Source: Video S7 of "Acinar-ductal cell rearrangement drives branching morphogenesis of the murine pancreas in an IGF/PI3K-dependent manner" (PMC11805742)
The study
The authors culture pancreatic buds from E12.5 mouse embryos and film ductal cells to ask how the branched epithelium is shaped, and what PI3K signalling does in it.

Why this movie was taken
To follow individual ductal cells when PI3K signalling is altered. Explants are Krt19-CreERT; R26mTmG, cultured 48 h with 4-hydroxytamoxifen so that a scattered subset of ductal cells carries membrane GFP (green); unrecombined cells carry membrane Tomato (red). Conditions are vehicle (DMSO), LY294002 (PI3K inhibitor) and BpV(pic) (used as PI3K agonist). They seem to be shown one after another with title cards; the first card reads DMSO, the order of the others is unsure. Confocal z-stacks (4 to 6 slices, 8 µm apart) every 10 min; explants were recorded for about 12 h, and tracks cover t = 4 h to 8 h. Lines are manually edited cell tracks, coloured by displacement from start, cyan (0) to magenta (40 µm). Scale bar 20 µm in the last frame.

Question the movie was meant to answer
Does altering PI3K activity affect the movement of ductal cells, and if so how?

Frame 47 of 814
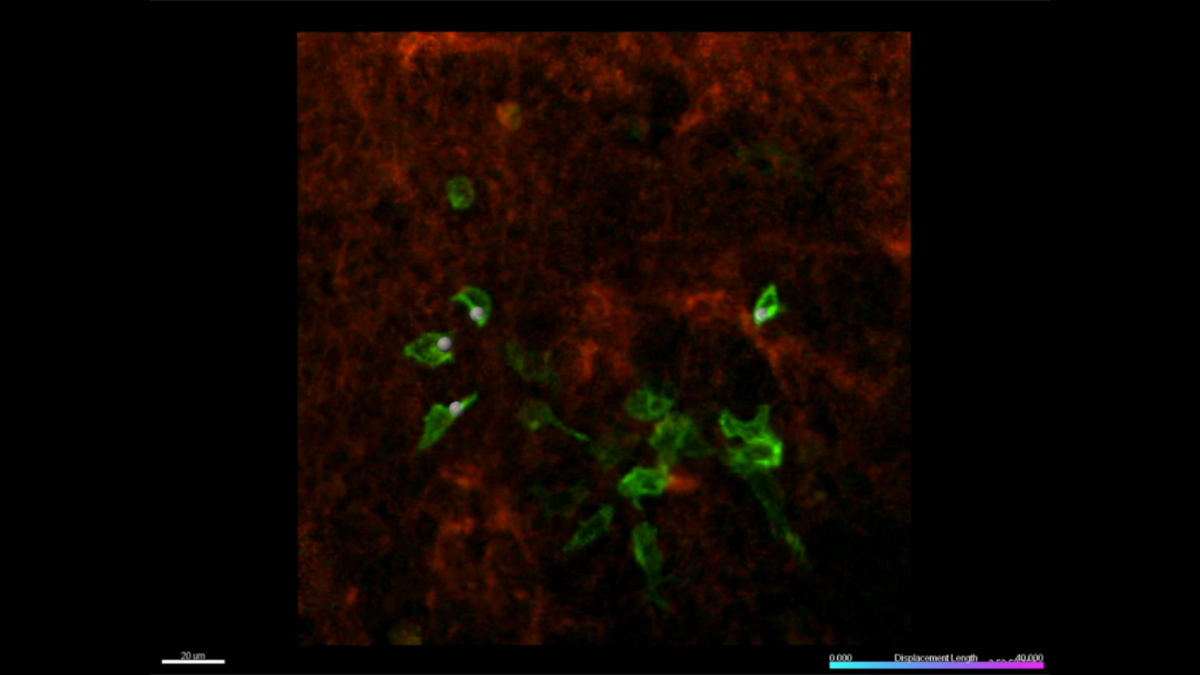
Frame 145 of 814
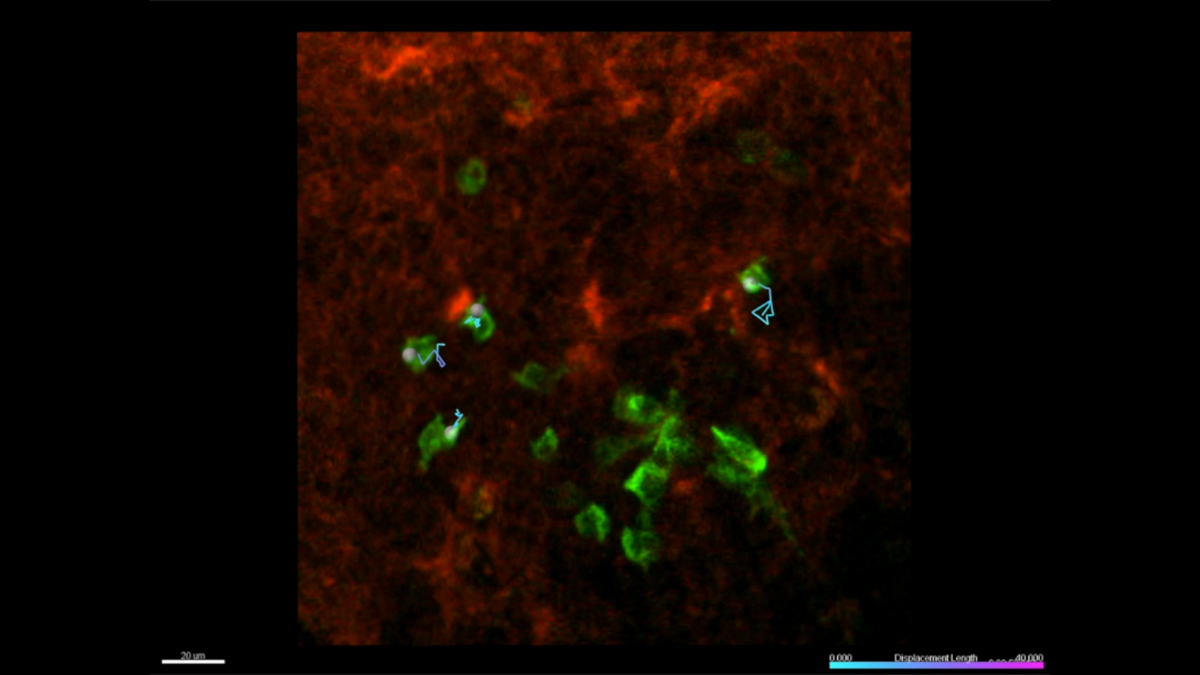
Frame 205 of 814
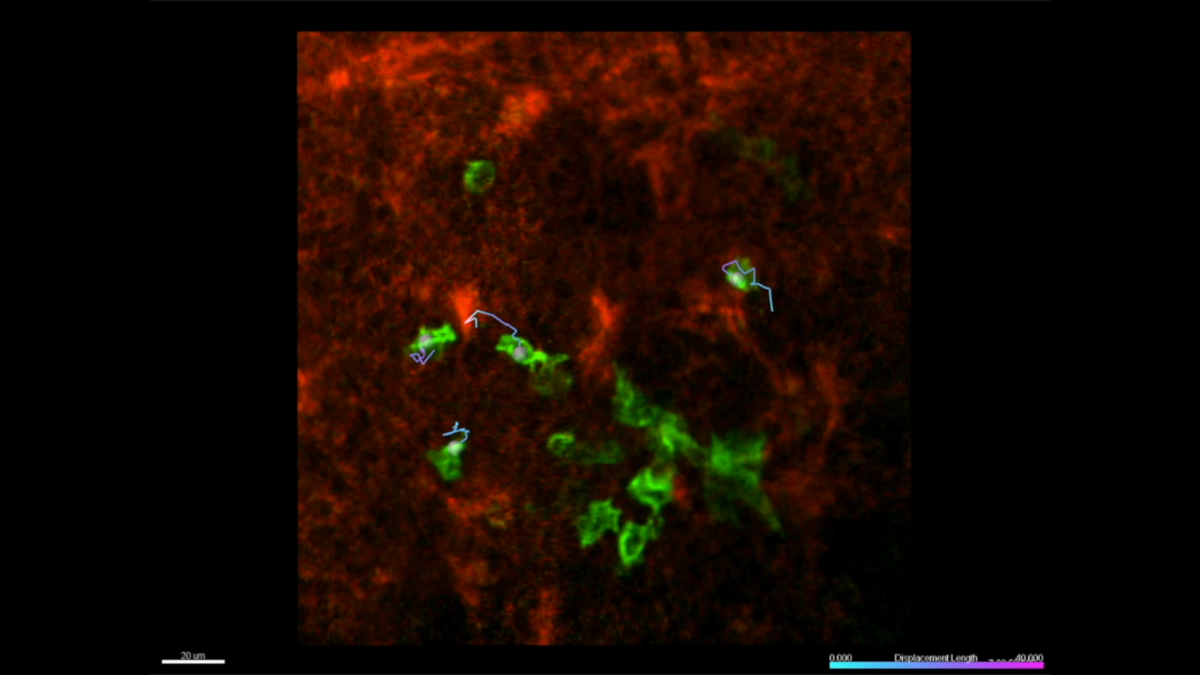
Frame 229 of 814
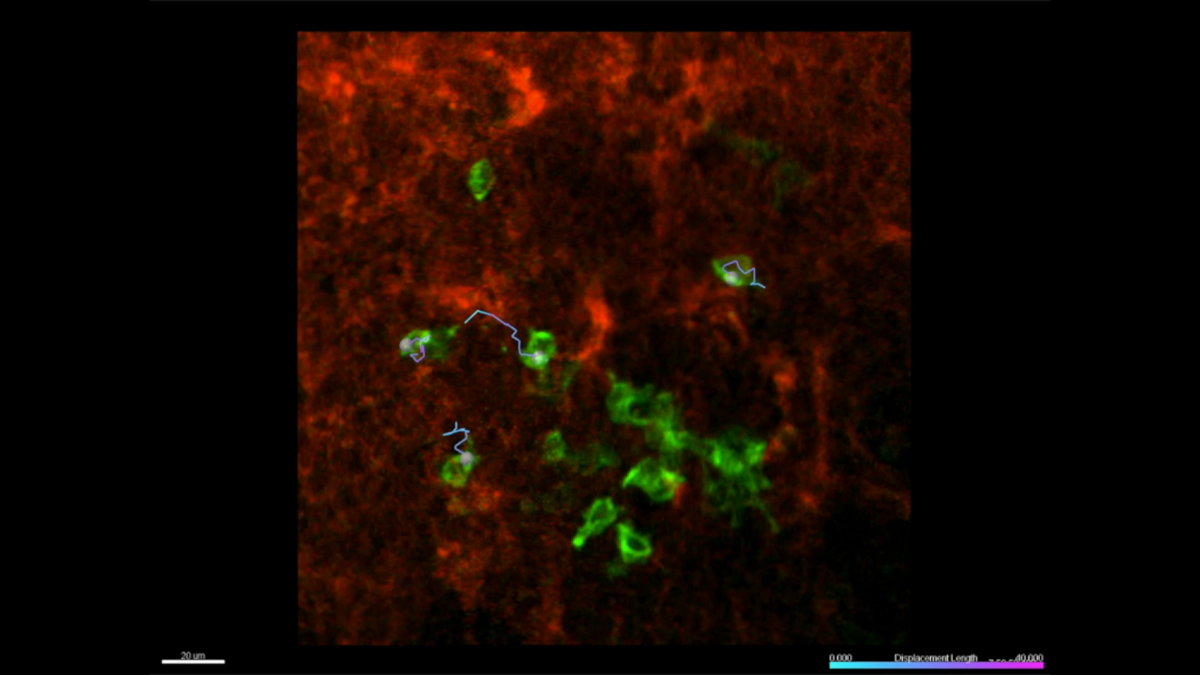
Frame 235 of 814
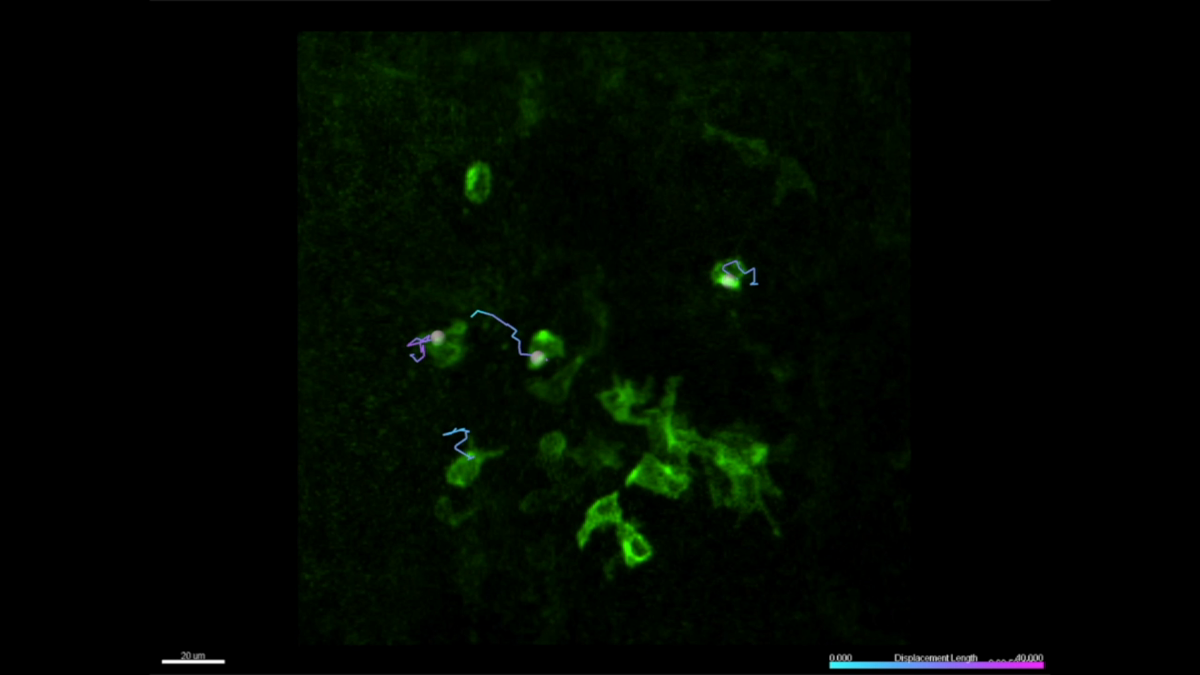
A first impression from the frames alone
PI3K perturbation seems to separate reach from lasting relocation. Seen: tracked points under LY294002 finish 2-5 µm from their starts. Three of four control cells finish 15-25 µm away. Under BpV(pic) one point makes excursions of tens of µm, yet the tracked bodies end only about 10 µm away because the cells reverse. Labelled cells change shape in all three conditions. Inference: PI3K may set how readily shape change becomes displacement, while excess PIP3 raises excursion size without persistence, so net travel would peak at intermediate signalling. Limits: three or four cells and one explant per condition, and spots sit on narrow ends under LY294002 and jump between ends under BpV(pic).

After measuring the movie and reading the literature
Travel peak untested; one treated cell circles
This movie is too small to show that duct cells travel furthest at normal PI3K signalling, and the paper's larger 2-hour data show the opposite order for the activated cells, though in one of five measured agonist-treated cells the label circles for almost three hours with little net travel.

What the claim needs and could not get: net travel of many whole cells over 4 to 5 hours, and persistence, in several explants. Neither can be had from this file, which has one field per condition.

The claim has two halves. Under LY294002, shape change is said not to become travel. That holds for 3 of 3 markers, which end 1 to 5 µm from their starts, and the paper reports it with far larger numbers: displacement falls while protrusions remain (Fig 6C, S5D). The markers exaggerate it, because they sit on pinned narrow ends; one body moved 13 µm while its marker moved 5.

Under BpV(pic), cells are said to reach far but return, so that travel peaks at normal signalling. Here 2 of 3 markers end near 10 µm but 1 of 3 ends 36 µm away. That marker follows an extending tip and then crosses to the opposite end of the cell, so neither its 47 µm excursion nor its end point describes the body. My own body tracks favour the first reader: median net 13.7 µm in 5 control cells, 9.7 in 5 usable LY objects and 9.7 in 5 BpV cells. BpV straightness is also below control at all three thresholds, though below LY at only two, and the displacement order changes with threshold. Against this, Fig 6C plots hundreds of cells from three explants per treatment, measured from automatic surfaces, and rises from LY through DMSO to BpV at every time. It covers 2-hour intervals, so it argues against a peak without testing the longer span. Elsewhere PTEN loss speeds collective migration without strong loss of persistence. I weigh the larger data more heavily.

One further thing is seen in 1 of 5 BpV bodies: the green signal circles. Its direction advances the same way for 16 intervals, measured without the marker, and its centroid makes 2.9 turns in 160 minutes with a net 4 µm. The 16 other objects reach at most 1.8 turns. Shuffled steps give 2.4 at the 99th percentile but once reached at least 3.4, and I chose the cell after looking. Later the turning reverses, and over the whole clip the cell nets 14 µm. A crawling cell, a bright edge moving round a still cell, or two cells cannot be told apart. A drug effect is untested. Organoid rotation in pancreas is known; the source text does not mention circling.

Verdict: marker numbers partly right; the LY half is the paper's own result; the peak is unproven and disfavoured.

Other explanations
1. Excess PIP3 raises reach without persistence, so lasting travel peaks at intermediate signalling (first reader). For: body medians, lower BpV than DMSO straightness. Against: Fig 6C order; 1 of 3 BpV spots ends 36 µm away; the circling label turns steadily rather than randomly. About 20%.
2. LY toxicity reduces movement. For: green fragments accumulate low in the LY field; the paper reports acinar death. Against: tracked LY cells stay intact. About 15% as a contributor.
3. Drift, focus or repeated frames make the condition difference. Against: drift small, one new image per interval. Under 5%.
For the circling cell only: (a) cell crawls round a lumen, neighbour or other centre, about 35%. (b) stationary cell with a bright cortex or bleb moving round its edge: ring about 15 to 18 µm wide, single-cell size, about 40%. (c) two labelled cells or out-of-plane motion in 8 µm slices, about 25%. A check panels show the crescent on successive sides but do not separate these.

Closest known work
PMC11805742 (source, opened): nearest. Same cells and drugs; inhibition splits protrusion from displacement, agonist raises displacement. Left over: persistence under BpV, and the one circling label.
PMC5818004 (opened in part): zebrafish endocrine cells under PI3K inhibitors keep overall membrane motility but lose fine protrusions. Differs: cell type; no overactivation in passages read.
PMC9372137 (opened in part): PTEN loss speeds collective astrocyte migration without strong defects in directionality or persistence, through protein-phosphatase activity. Differs: cell type and genetic loss; speaks against assuming a persistence cost.
PMC7903752 (opened in part): whole-monolayer rotation in mouse pancreas organoids and in human cholangiocarcinoma organoids. Differs: collective, organoids, no PI3K test in passages read. Left over: a single labelled body in an explant.
PMC10903482 (search opening only): back-and-forth and rotational motion in mammary organoids.

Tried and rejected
Automatic segmentation to rank conditions: order changes with threshold. First-to-last registration: implausible shifts in DMSO and LY, so summed step drift used. Longest-run-of-turns: gave a false 17 for a stalled LY tracker, so winding and a step shuffle used. LY upper-pair body merged with its neighbour; fast BpV body not separable. First draft called BpV straightness lowest throughout and left out that body medians favour the first reader; both corrected. Scripts in checks stopped on errors and were rerun.

